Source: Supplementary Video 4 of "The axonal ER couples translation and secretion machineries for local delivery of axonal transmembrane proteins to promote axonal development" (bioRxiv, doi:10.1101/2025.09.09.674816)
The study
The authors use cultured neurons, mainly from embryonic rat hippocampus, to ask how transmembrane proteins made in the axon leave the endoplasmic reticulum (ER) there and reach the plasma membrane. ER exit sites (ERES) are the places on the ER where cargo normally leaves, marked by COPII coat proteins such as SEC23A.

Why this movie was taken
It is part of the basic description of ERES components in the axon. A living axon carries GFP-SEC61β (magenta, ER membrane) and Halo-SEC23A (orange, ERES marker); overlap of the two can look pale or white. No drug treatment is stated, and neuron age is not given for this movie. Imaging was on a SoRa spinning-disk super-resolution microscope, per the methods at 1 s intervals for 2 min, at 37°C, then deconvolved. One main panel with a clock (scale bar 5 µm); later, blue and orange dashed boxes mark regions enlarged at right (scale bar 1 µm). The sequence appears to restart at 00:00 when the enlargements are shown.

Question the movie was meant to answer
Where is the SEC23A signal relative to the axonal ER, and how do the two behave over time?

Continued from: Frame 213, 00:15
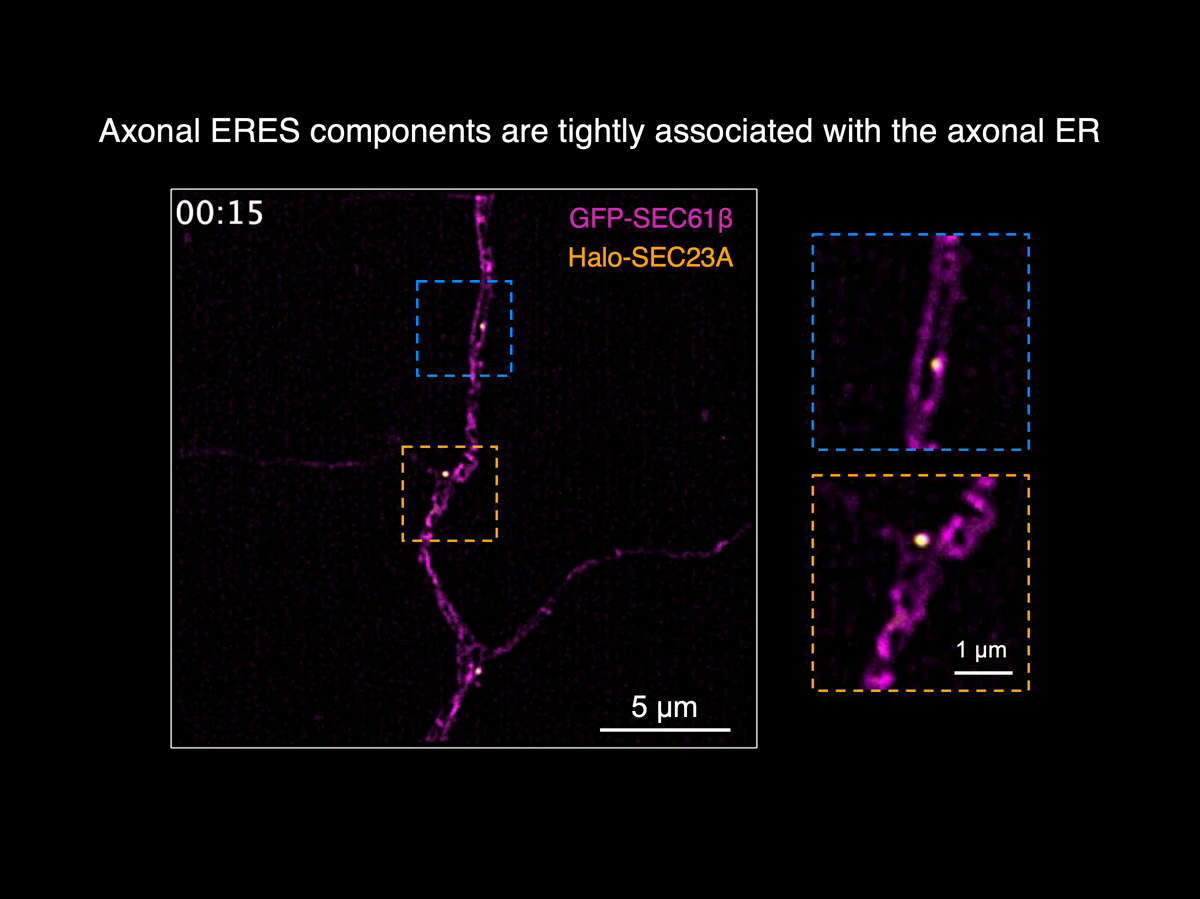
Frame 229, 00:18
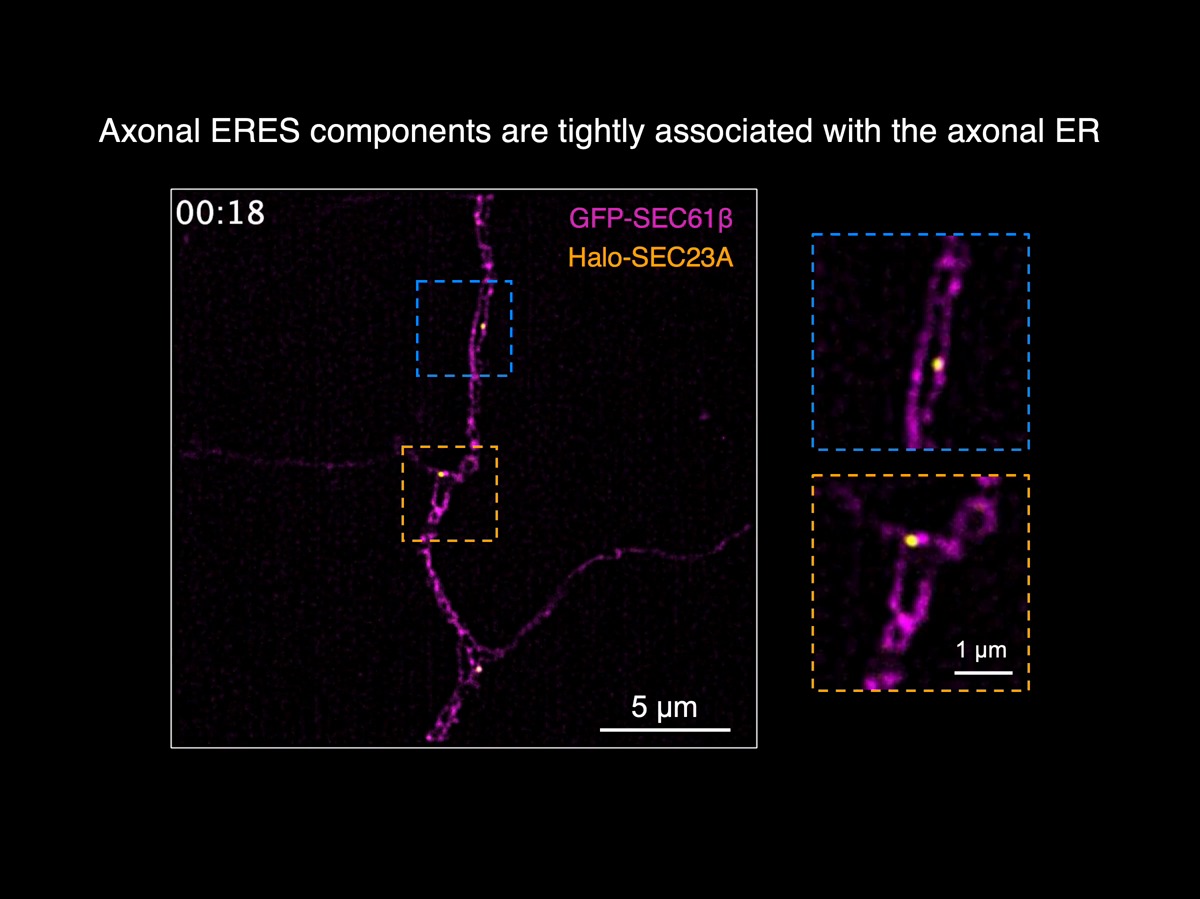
The axon's ER reconnects visibly to the exit site at the upper junction, making brief detachment of the coat less likely. By 00:16 a bright, curved tubule spans the gap seen at 00:15 and ends at the SEC23A punctum. By 00:17 the side process's tubule is visible up to the same spot, and by 00:18 one rail of a newly opened, elongated loop also meets it. The coat therefore sits at or beside a three-way ER junction, having moved only about 0.15 µm toward the side process. A thin or out-of-focus tubule probably held it throughout, though a new tubule could have grown in and fused within a second. These connections could themselves steady the site, so my suggested separate anchor is not required.

On the narrow shaft, the coat barely moves and stays on the same strand, even as that strand thins to faint beads just below it by 00:18. The lower-junction site also remains in place.

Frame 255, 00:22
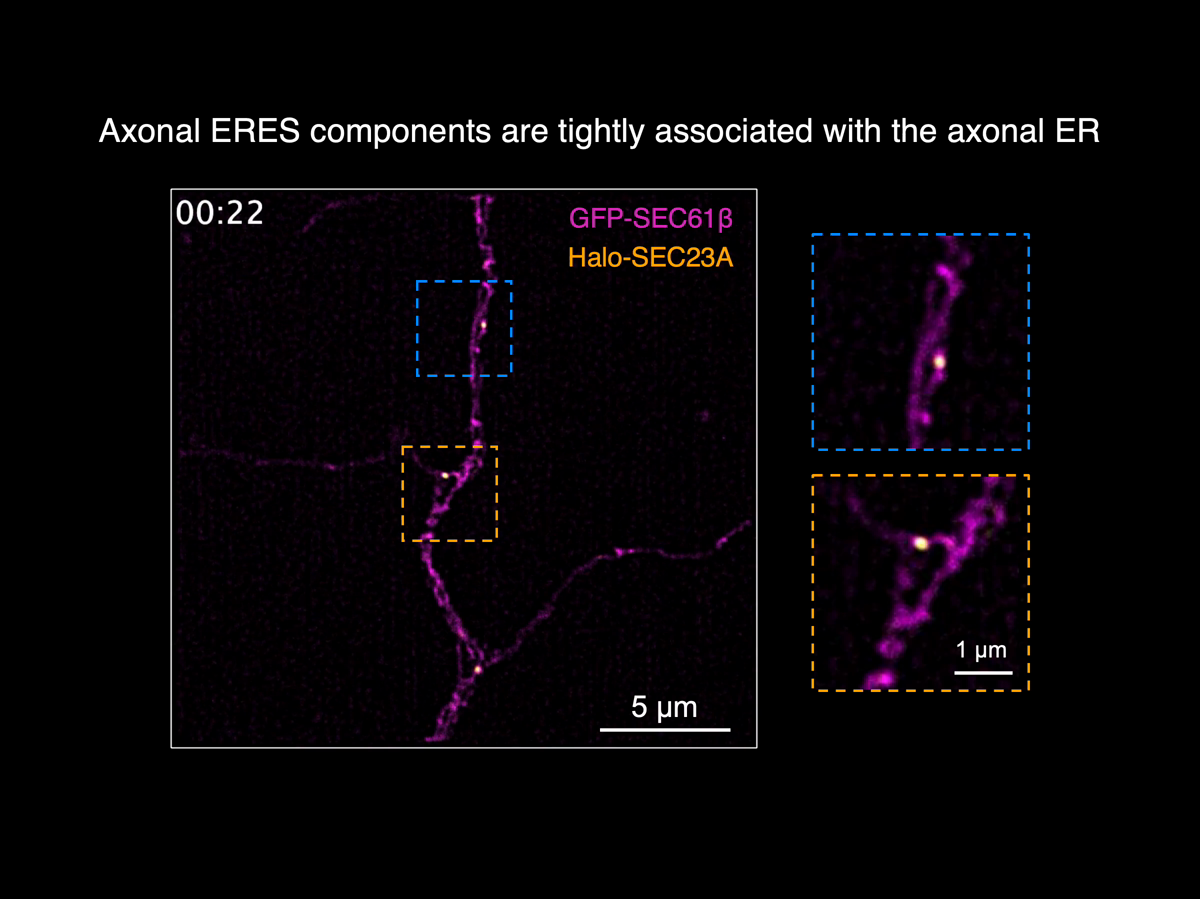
The axon's ER shifts its main route past the upper-junction exit site, and the site outlasts one of the connections I had credited with steadying it. From 00:19 the far rail of the elongated loop extends up to the shaft network, and by 00:22 it forms a thick, continuous strand. The rail meeting the SEC23A punctum meanwhile breaks into faint beads. A short arched tubule still links the punctum to the shaft, and the side process's tubule now reaches it as one smooth curve. The coat drifts about 0.2 µm toward the shaft, perhaps because tension along this tubule pulls the domain inward. The fading rail may have thinned, retracted or left focus.

On the narrow shaft, the two strands come together just above the coat by 00:22, leaving it on a short side arm that rejoins the main strand below. The punctum moves less than 0.1 µm, so it stays put as strands zip beside it. The lower-junction site is still.

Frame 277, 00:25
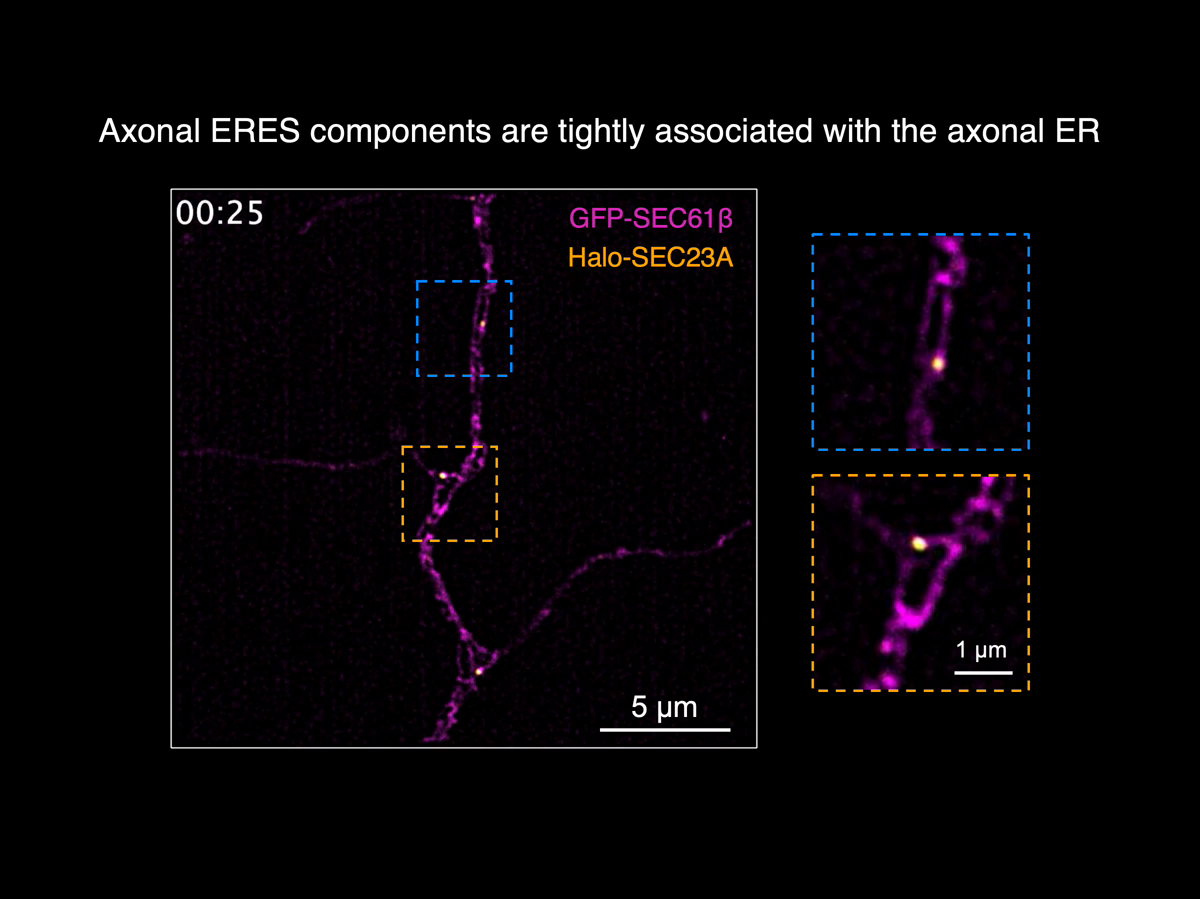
The axon's exit sites hold their positions while ER loops close, reopen and change shape around them. At the upper junction, the rail that had broken into faint beads returns by 00:25 as a distinct tubule running up almost to the SEC23A punctum, and the short arch straightens into the top of an elongated loop, with the coat at its corner. That rail had therefore probably thinned or left focus rather than retracted, so I overstated the case that the site had outlasted a lost connection. Straightened edges suggest membrane tension, yet the coat slips back about 0.1 µm toward the side process by 00:23 and stays near there, so the inward pull I proposed did not last.

On the narrow shaft, the strands merge into one band at 00:23, then part again from above the coat downward. The coat first lies on one arm of the new loop, then by the end of the interval sits where the two arms meet, again having barely moved. The meeting point shifted to the coat; whether the membranes fused there or only touch is unresolved. The lower-junction site shifts only about 0.1 µm.

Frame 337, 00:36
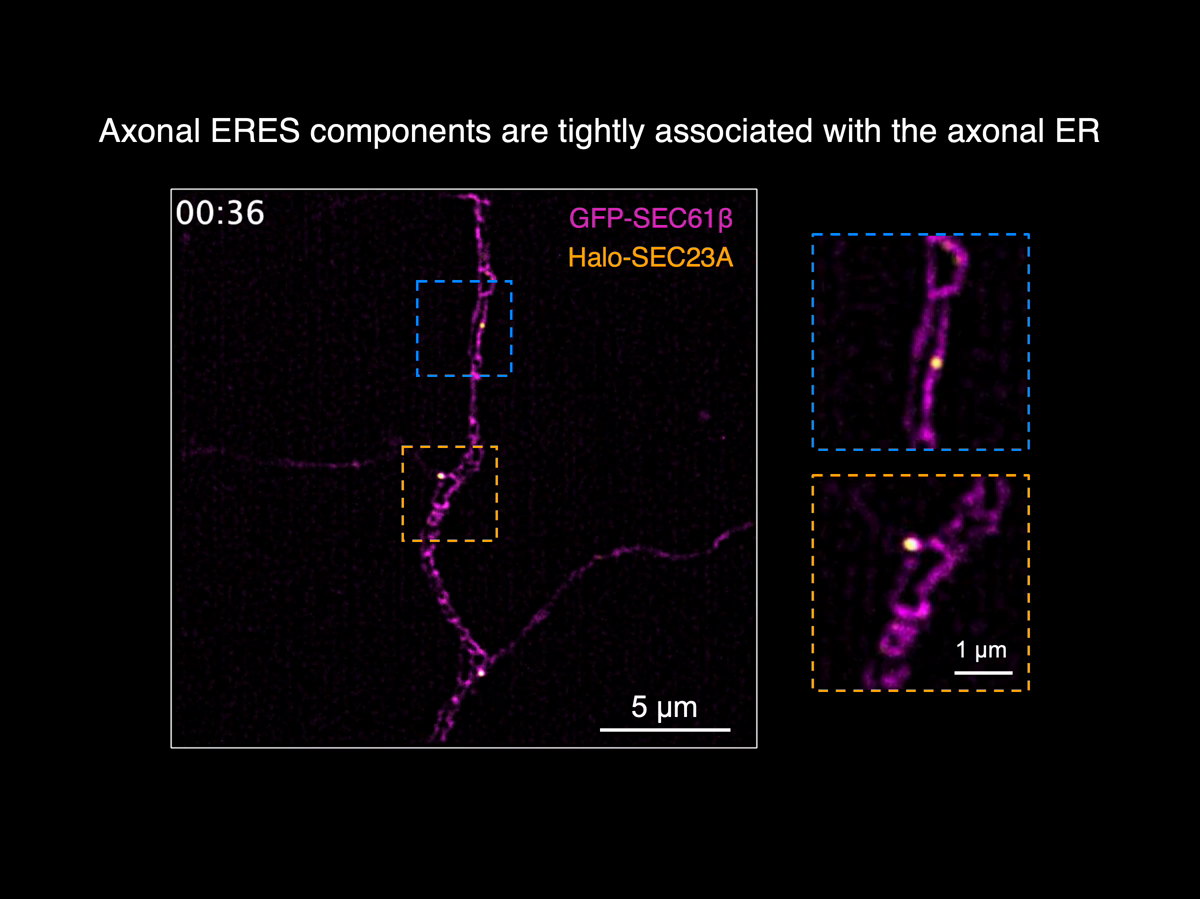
The axon's exit site on the narrow shaft stays with one particular tubule as the ER strands around it separate. The two strands unzip past the SEC23A punctum, and by 00:30 they run side by side above and below it, with the coat clearly on just one. The meeting point I placed at the coat at 00:25 was therefore probably passing contact between tubules, not a stable fused junction. The punctum moves about 0.25 µm away from the upper junction by 00:30 and mostly returns within a second, still on the same strand, as expected of a membrane domain that slides or flexes with its tubule. A wider ER loop opens farther along the shaft by 00:28 and widens further by 00:36.

At the upper junction, the elongated loop narrows and its nearer rail fades next to the coat, while small meshes open in the shaft on either side. The coat shifts only about 0.15 µm toward the side process and keeps a short link to the shaft. The lower-junction site shifts no more than about 0.1 µm overall, and no punctum visibly sheds a carrier.

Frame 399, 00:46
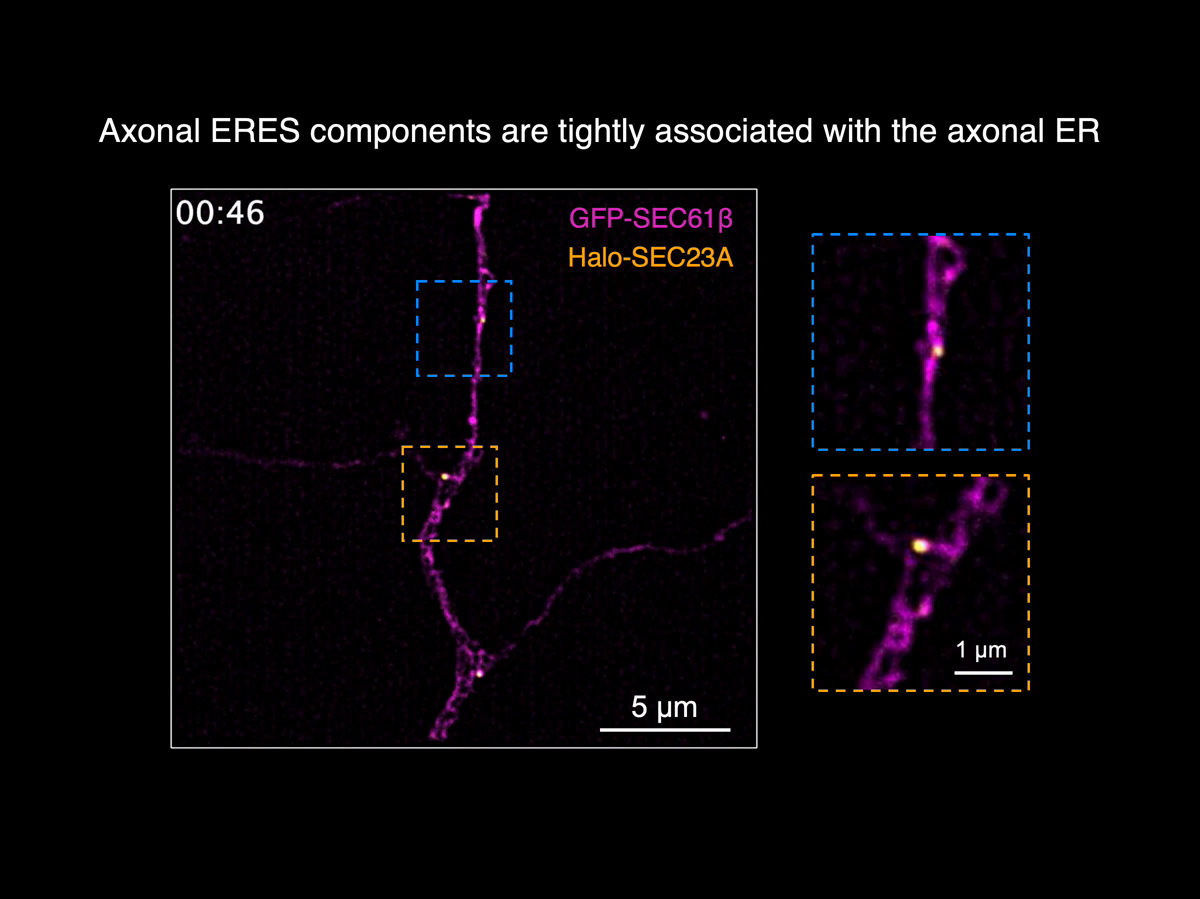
The axon's ER strands zip back together past the exit site on the narrow shaft, which supports reading their earlier meeting point as passing contact. They join just below the SEC23A punctum at 00:37 and form one band by 00:39. They part into a narrow loop above the coat at 00:41, then close again by 00:46. The coat moves about 0.25 µm away from the upper junction by 00:39, then holds through the later opening and closing. A domain that slid briefly with its tubule fits, although the merged band no longer shows which strand carries it.

At the upper junction, the coat drifts about 0.15 µm toward the shaft. The link beside it dims at 00:39 and is bright again by 00:41. By 00:46 the rail that had faded next to the coat runs down to the shaft again, while the far rail is patchy, so the earlier fading was probably thinning or focus rather than loss.

Near the lower junction the ER spreads into a more open mesh. Its exit site shifts about 0.2 µm by 00:41 and mostly returns, while its SEC23A signal falls about 40% by 00:41 and only partly recovers. The SEC61β around it does not dim, so the site may have lost coat, though a small punctum tilting out of focus would look similar.

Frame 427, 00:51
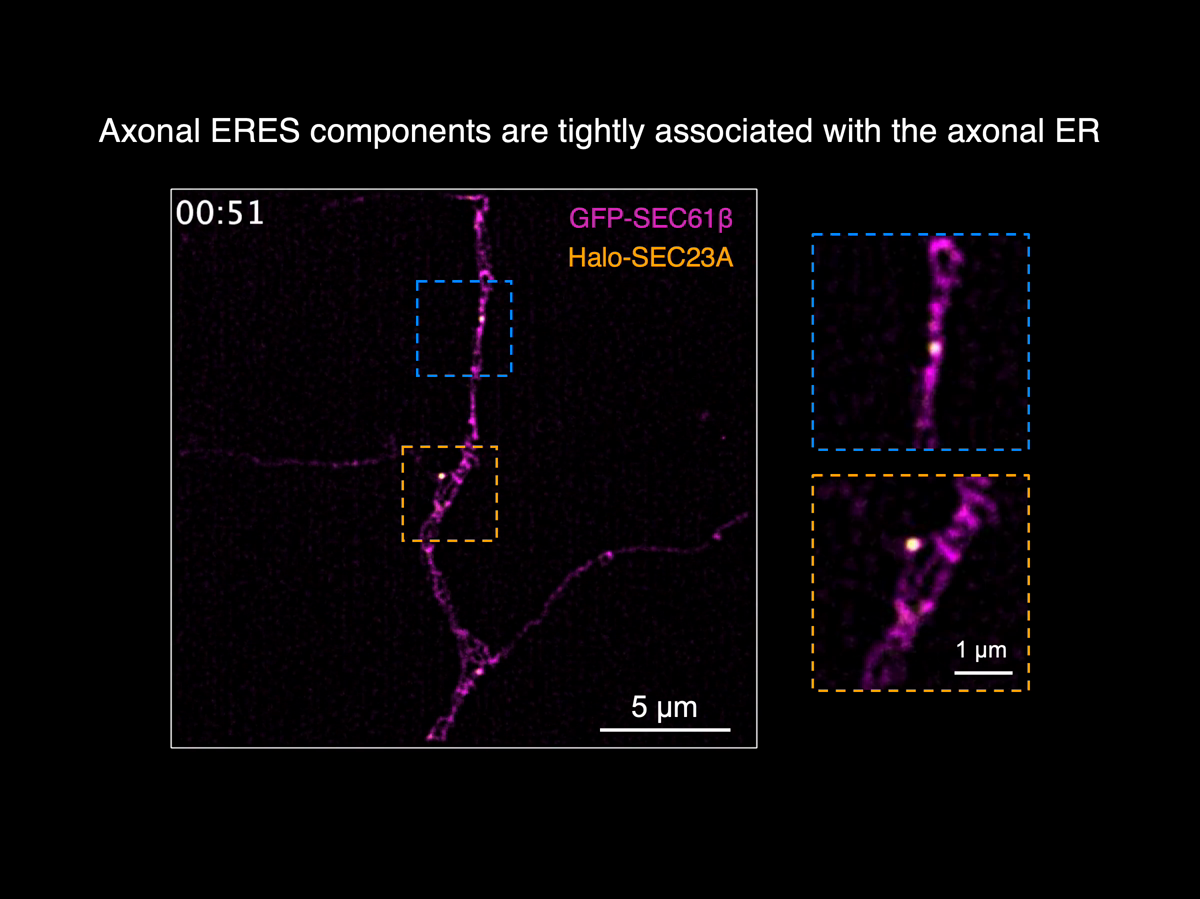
The axon's ER separates visibly from the exit site at the upper junction for a second time, and again the coat stays behind. The link from the SEC23A punctum to the shaft dims at 00:47, brightens by 00:48 and becomes a short, SEC61β-rich bridge at 00:49. The bridge then vanishes, and by 00:51 a dim gap of roughly 0.4 µm separates the coat from a closed, elongated shaft loop, while the side process's tubule is also very faint. The punctum moves only about 0.1 µm, toward that process. SEC61β stays concentrated under the coat, and a faint trace above empty background still crosses the gap, so a thin or out-of-focus tubule probably tethers it, as after the 00:15 gap; blur from two bright neighbours could also fill that distance. A detached membrane fragment or carrier is still possible; reconnection would argue against it.

On the narrow shaft, the ER strand becomes beaded, with a small loop above, and a short ER spur sticks out just below the coat at 00:49 to 00:50. The coat shifts about 0.1 µm and stays on its strand. The lower-junction site shifts about 0.1 µm, and its SEC23A signal drops again after its partial recovery.

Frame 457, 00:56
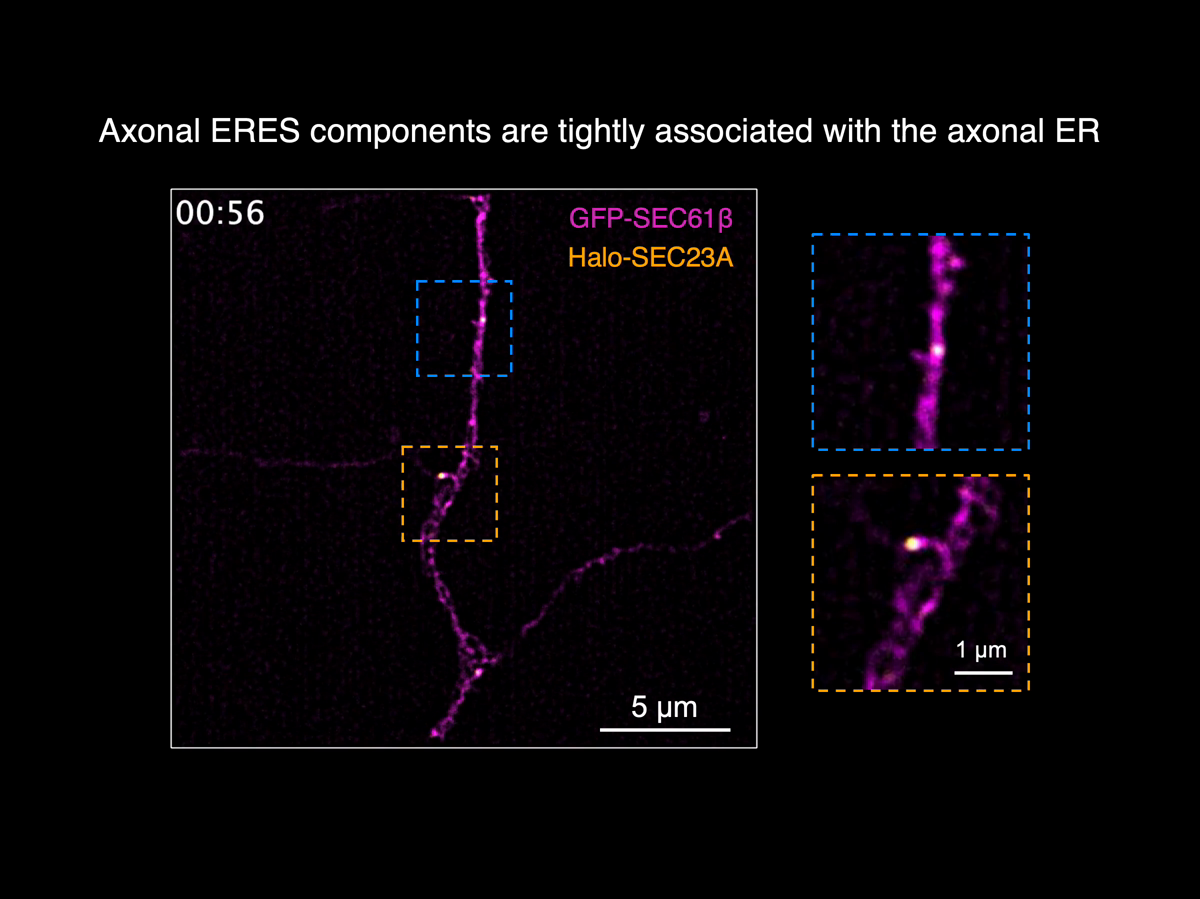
The axon's ER reconnects visibly to the exit site at the upper junction, which argues against the coat having sat on a detached fragment or free carrier. From 00:52 a SEC61β-rich node on the shaft faces the SEC23A punctum, and a faint edge of the loop approaches it at 00:53. The remaining gap narrows at 00:54, a short bridge closes it at 00:55, and by 00:56 a smooth, curved tubule joins coat to shaft. The side process's tubule also becomes faintly traceable again. The coat moves no more than about 0.1 µm, so membrane returns to the site rather than the site to the membrane. A thin tubule refilling with membrane, or returning to focus, is likelier than a new one finding the same spot twice, though regrowth and fusion remain possible.

On the narrow shaft, the short ER spur seen at 00:49 is unclear from 00:51 to 00:53 but is back beside the coat by 00:54 and then persists, perhaps a sprouting tubule or the end of a parted strand. The coat barely moves there, and the lower-junction site stays put.

